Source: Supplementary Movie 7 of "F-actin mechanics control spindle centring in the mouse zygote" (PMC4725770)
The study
The authors film mouse one-cell embryos after in vitro fertilization, while the maternal and paternal DNA are still in two separate nuclei (pronuclei) and through the first division. They test what actin, the actin motor Myosin-Vb, microtubules and cortical tension do in positioning the DNA.

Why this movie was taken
It tests the role of Myosin-Vb. The embryo expresses the Myosin-Vb tail, which acts as a dominant negative, and His-RFP, a histone marker of DNA/chromosomes (purple, projection over 20 µm), overlaid on transmitted light. In this embryo the two pronuclei start near the cortex and far from each other; a companion movie shows an embryo in which they start close together. Single panel, 5 frames. The caption says the first picture is 4 h after fertilization, then one every 1 h; no clock is printed, and whether the first interval is also 1 h is not certain. Scale bar 10 µm.

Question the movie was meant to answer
When Myosin-Vb is inhibited and the pronuclei start far apart, where are the two DNA sets over time, how do they behave through the first division, and does the shape of the embryo change?

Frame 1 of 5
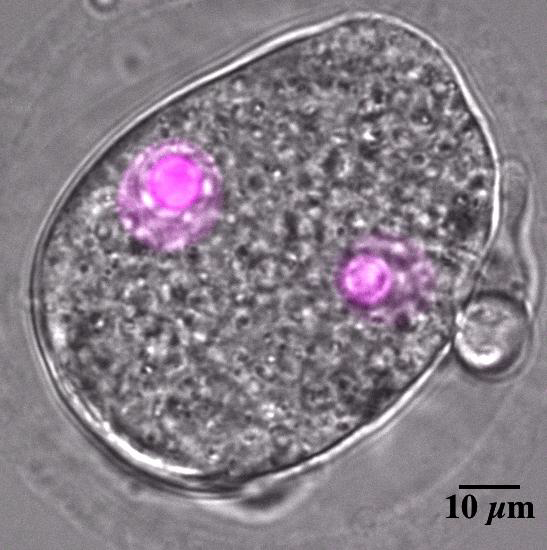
The system is a mouse zygote whose maternal and paternal genomes still sit in separate pronuclei. Normally both pronuclei move inward from the cortex and meet near the cell centre. Their envelopes then break down, and a separate acentrosomal spindle assembles around each genome; the two spindles line up side by side and segregate both sets in parallel (PMC8563290). In mouse oocytes, actin-positive vesicles driven by Myosin-Vb are more active toward the cortex, and this gradient helps to centre the nucleus (PMC7054987). Whether the same gradient acts in zygotes is debated: in one study pronuclei still moved inward without Rab11a vesicles, later carried by microtubules and dynein (PMC7864974). Here the Myosin-Vb tail, which binds cargo but lacks the motor head, should compete with the endogenous motor. The test is whether widely separated genomes can still unite and centre before division.

The embryo is in interphase: His-RFP fills two intact, round pronuclei, about 15–17 µm wide, with no condensed chromosomes. In each, the signal is strongest at a large round body, probably a nucleolus precursor body with histone in or around it. The pronuclei lie about 38 µm apart, each with its rim within several micrometres of the cortex. The one beside the polar body is probably maternal, since meiosis finishes there; the other, slightly larger, is probably paternal. The cell is already ovoid rather than spherical, a baseline for later shape changes. One frame cannot show whether the pronuclei are moving.

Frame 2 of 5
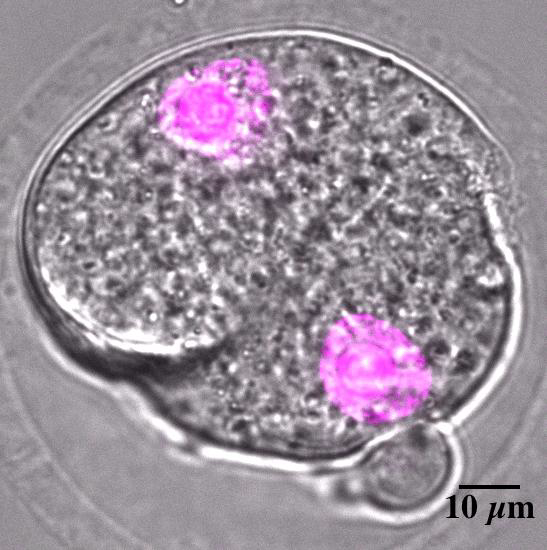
The two pronuclei have grown without uniting: both remain in interphase at the cortex, in an embryo that has deformed around them. Their centres are now about 50 µm apart, up from 38 µm, and each centre is only about 12 µm from the cell surface. The polar body's new position shows that the embryo has rolled, so part of this increase may be a change of view rather than true separation. Even so, neither genome has moved inward. In a control embryo from the same study, pronuclei that began about 31 µm apart were touching near the centre at its second frame, 12 h later. The contrast fits loss of Myosin-Vb-driven centring, although single embryos cannot prove it.

The pronucleus beside the polar body has grown to about 18 µm, and His-RFP is stronger throughout both, with no condensed chromosomes visible. Continued nuclear import and reporter accumulation over what may be many hours, rather than one, probably explain this.

The cell surface now shows a deep one-sided fold and a shallower notch opposite. With both nuclei apparently intact, this is unlikely to be cytokinesis. Mouse zygotes are known to alternate between distorted and rounder shapes during interphase (PMC8713988), so the fold may be a strong form of that cortical activity. Uneven cortical tension could produce it but is not measured here, and rolling may have exposed part of the fold.

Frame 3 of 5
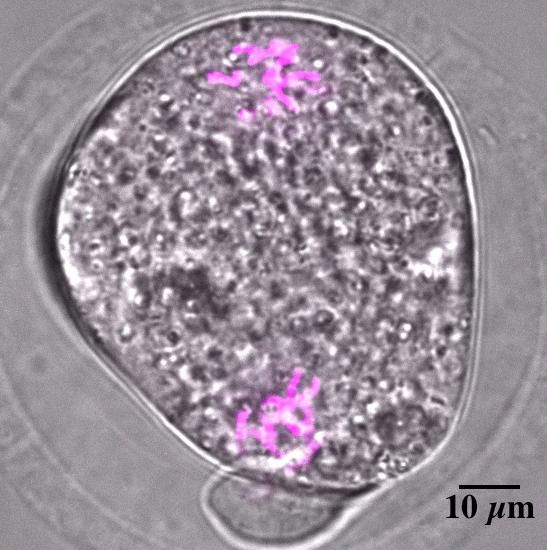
Both parental genomes have entered mitosis without meeting. His-RFP now marks condensed, rod-like chromosomes in two loose groups about 56 µm apart at opposite ends of the cell, each centred about 10 µm from the cortex and one still beside the polar body. The round nuclear outlines have disappeared, so both envelopes have probably broken down. That both genomes condensed within the same interval suggests that mitotic kinase activity, spreading through their shared cytoplasm, triggers entry regardless of position. Pronuclear meeting is therefore not required for mitotic entry here.

Neither group forms a compact metaphase plate, which fits prometaphase. Normal mouse zygotes also assemble one spindle around each genome, then bring the two into alignment (PMC8563290), so two spindles would not in themselves be a defect. What is unusual here is the distance, which makes alignment look difficult. Microtubules are unlabelled, so the spindles themselves are not seen.

The deep fold is no longer visible and the outline is smooth, tapering toward the polar body. The fold either relaxed or rolled out of view; if it relaxed, it was not a committed cleavage furrow. Mouse zygotes are known to smooth their surface around envelope breakdown as a rounder form develops (PMC8713988), which this may reflect, but this cell is not yet round and its cortical tension is not measured.

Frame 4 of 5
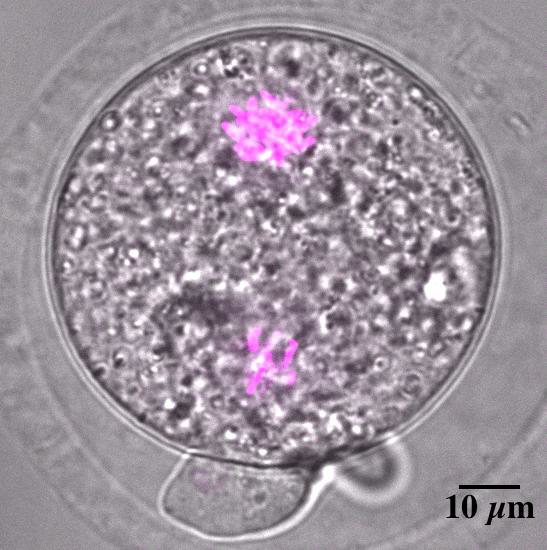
The two genomes finally move inward, but only after mitotic entry, and they remain separate. His-RFP shows their centres about 38 µm apart instead of 56 µm, with each set roughly 16 µm from the nearest cortex, up from about 10 µm. The embryo has meanwhile rounded from an ovoid to a near-circular outline a little over 70 µm across. Its long axis shortened by only about 7 µm, so rounding alone does not readily explain the approach, although a change of view could contribute.

Separate spindles shifting each set, or mitotic actin pushing them toward the centre, could explain this late movement, as could residual Myosin-Vb activity; none is visible. Actin is a real candidate: in an embryo of the same study given cytochalasin D around envelope breakdown, the two sets joined but stayed about 10 µm off centre. The set far from the polar body has gathered into a compact rosette, probably a prometaphase or metaphase arrangement seen obliquely. The polar-body-side set shows fewer, loosely spaced rods and less than half the His-RFP signal of the other, perhaps because some chromosomes lie outside the projected depth. Neither set shows clear anaphase. Rounding at the start of mitosis is also known in normal mouse zygotes (PMC8713988), so it need not reflect Myosin-Vb inhibition; tension is unmeasured here.

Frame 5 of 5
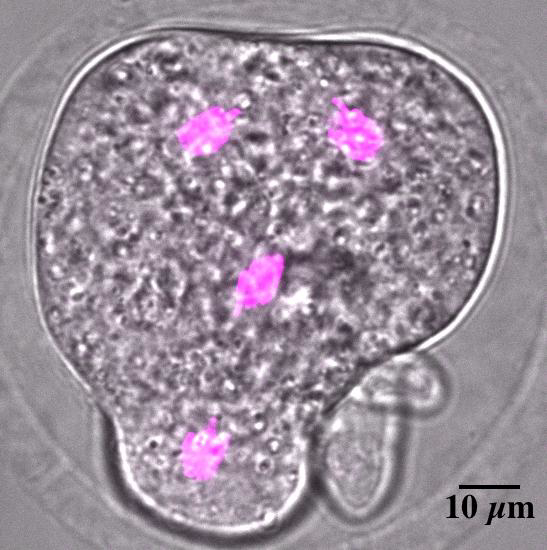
The two parental genomes have divided separately, probably on two spindles that never aligned in one cytoplasm. His-RFP now marks four compact masses: a pair about 24 µm apart far from the polar body and a pair about 30 µm apart on its side. Their midpoints match the two earlier sets and remain about 39 µm apart, while projecting chromatin points roughly toward each presumed sister, suggesting late anaphase or early telophase. Two comparable polar-body-side masses support the earlier idea that part of that set was outside the projection. The two axes lie about 70° apart, unlike normal zygotes, where the paired spindles become parallel before anaphase (PMC8563290).

The cortex bulges around the outermost mass, with an incomplete constriction, about 33 µm wide, crossing the polar-body-side division axis. Spindle signals reaching the nearby cortex probably positioned this eccentric furrow through RhoA and actomyosin, none of which is labelled. The other pair has only a shallow cortical dip above it. If this furrow closes, the small cell would inherit one mass and the large cell three. In other mouse zygotes, perturbed alignment of the two spindles also sends the genomes in different directions and gives binucleate or multi-way divisions (PMC8563290). The defect here is therefore best read as failed union and alignment under Myosin-Vb inhibition; completion of the division is not shown.

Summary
Normally, actin- and microtubule-based forces bring the two pronuclei together near the centre of the zygote, and the two spindles that form around them align before anaphase (PMC7864974, PMC8563290). Here, with the Myosin-Vb tail expressed, the parental genomes stayed apart throughout. By the caption, the frames fall at 4, 5, 6, 7 and 8 h. Mouse zygotes usually complete the first mitosis about 22–24 h after fertilization (PMC8843819), and the study's matching control film has 12 h between its first two frames, so the first interval here was probably many hours.

In the first frame, two interphase pronuclei lay near the cortex, 38 µm apart. At the next frame (nominally 5 h) they had grown, were about 50 µm apart, and the cell was folded. One hour later, both genomes had condensed into chromosomes at opposite ends, about 56 µm apart. At nominally 7 h the cell was round, and the sets had moved inward to 38 µm apart without joining. At nominally 8 h each set had split into two, giving four masses, probably on two spindles. The cortex was constricting off a small lobe holding one mass.

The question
The movie answers this clearly for position and shape, and partly for the division. The genomes stayed peripheral through interphase (frames 1–2) and mitotic entry (frame 3). They then moved partly inward but remained separate (frame 4), and each segregated on its own (frame 5). The embryo went from ovoid to folded, smooth and tapered, round, and finally strongly lopsided, although rolling affects some of this. In a control embryo, pronuclei starting about 31 µm apart touched before mitosis and their chromosomes joined in one plate. In the companion Myosin-Vb-tail embryo, pronuclei that began close together gave one plate, but it stayed near the cortex. The starting separation thus probably decides whether the genomes join, and centring fails in interphase either way. Single embryos cannot prove the cause. Deformation and rounding also occur in untreated mouse zygotes (PMC8713988), so shape alone is not evidence of Myosin-Vb loss. Completed cytokinesis, later nuclei and the spindles themselves are not shown.

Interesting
First, the two genomes condensed and later split within the same sampling intervals, despite lying about 40–55 µm apart. Shared cytoplasmic Cdk1 and APC/C activity could coordinate them. I am fairly confident of synchrony at hourly resolution only. Minute-scale imaging with a cyclin B reporter, after delaying attachment of one set, would test it.

Second, the sets approached each other by about 18 µm only after mitotic entry, as the cell rounded. Spindle microtubules, mitotic actin or residual Myosin-Vb could move them. A cytochalasin-treated embryo of the same study joined its sets but left them about 10 µm off centre, which favours a role for actin in the centring part. I am moderately sure of the movement, since rolling may contribute, and unsure of the mechanism. Full three-dimensional tracking with cytochalasin or low-dose nocodazole added to Myosin-Vb-tail embryos would help separate these.

Third, the division axes lie about 70° apart. Two spindles are normal in the mouse, so the abnormality is that they never met and aligned. The deep constriction crosses the axis pointing toward the cortex, while the axis running along the cortex has only a shallow dip. Spindle orientation and cortical proximity may select the furrow, leaving three masses in one cell and one in the other. The geometry is clear, the outcome uncertain. Labelled tubulin and active RhoA, filmed through abscission, would test this.

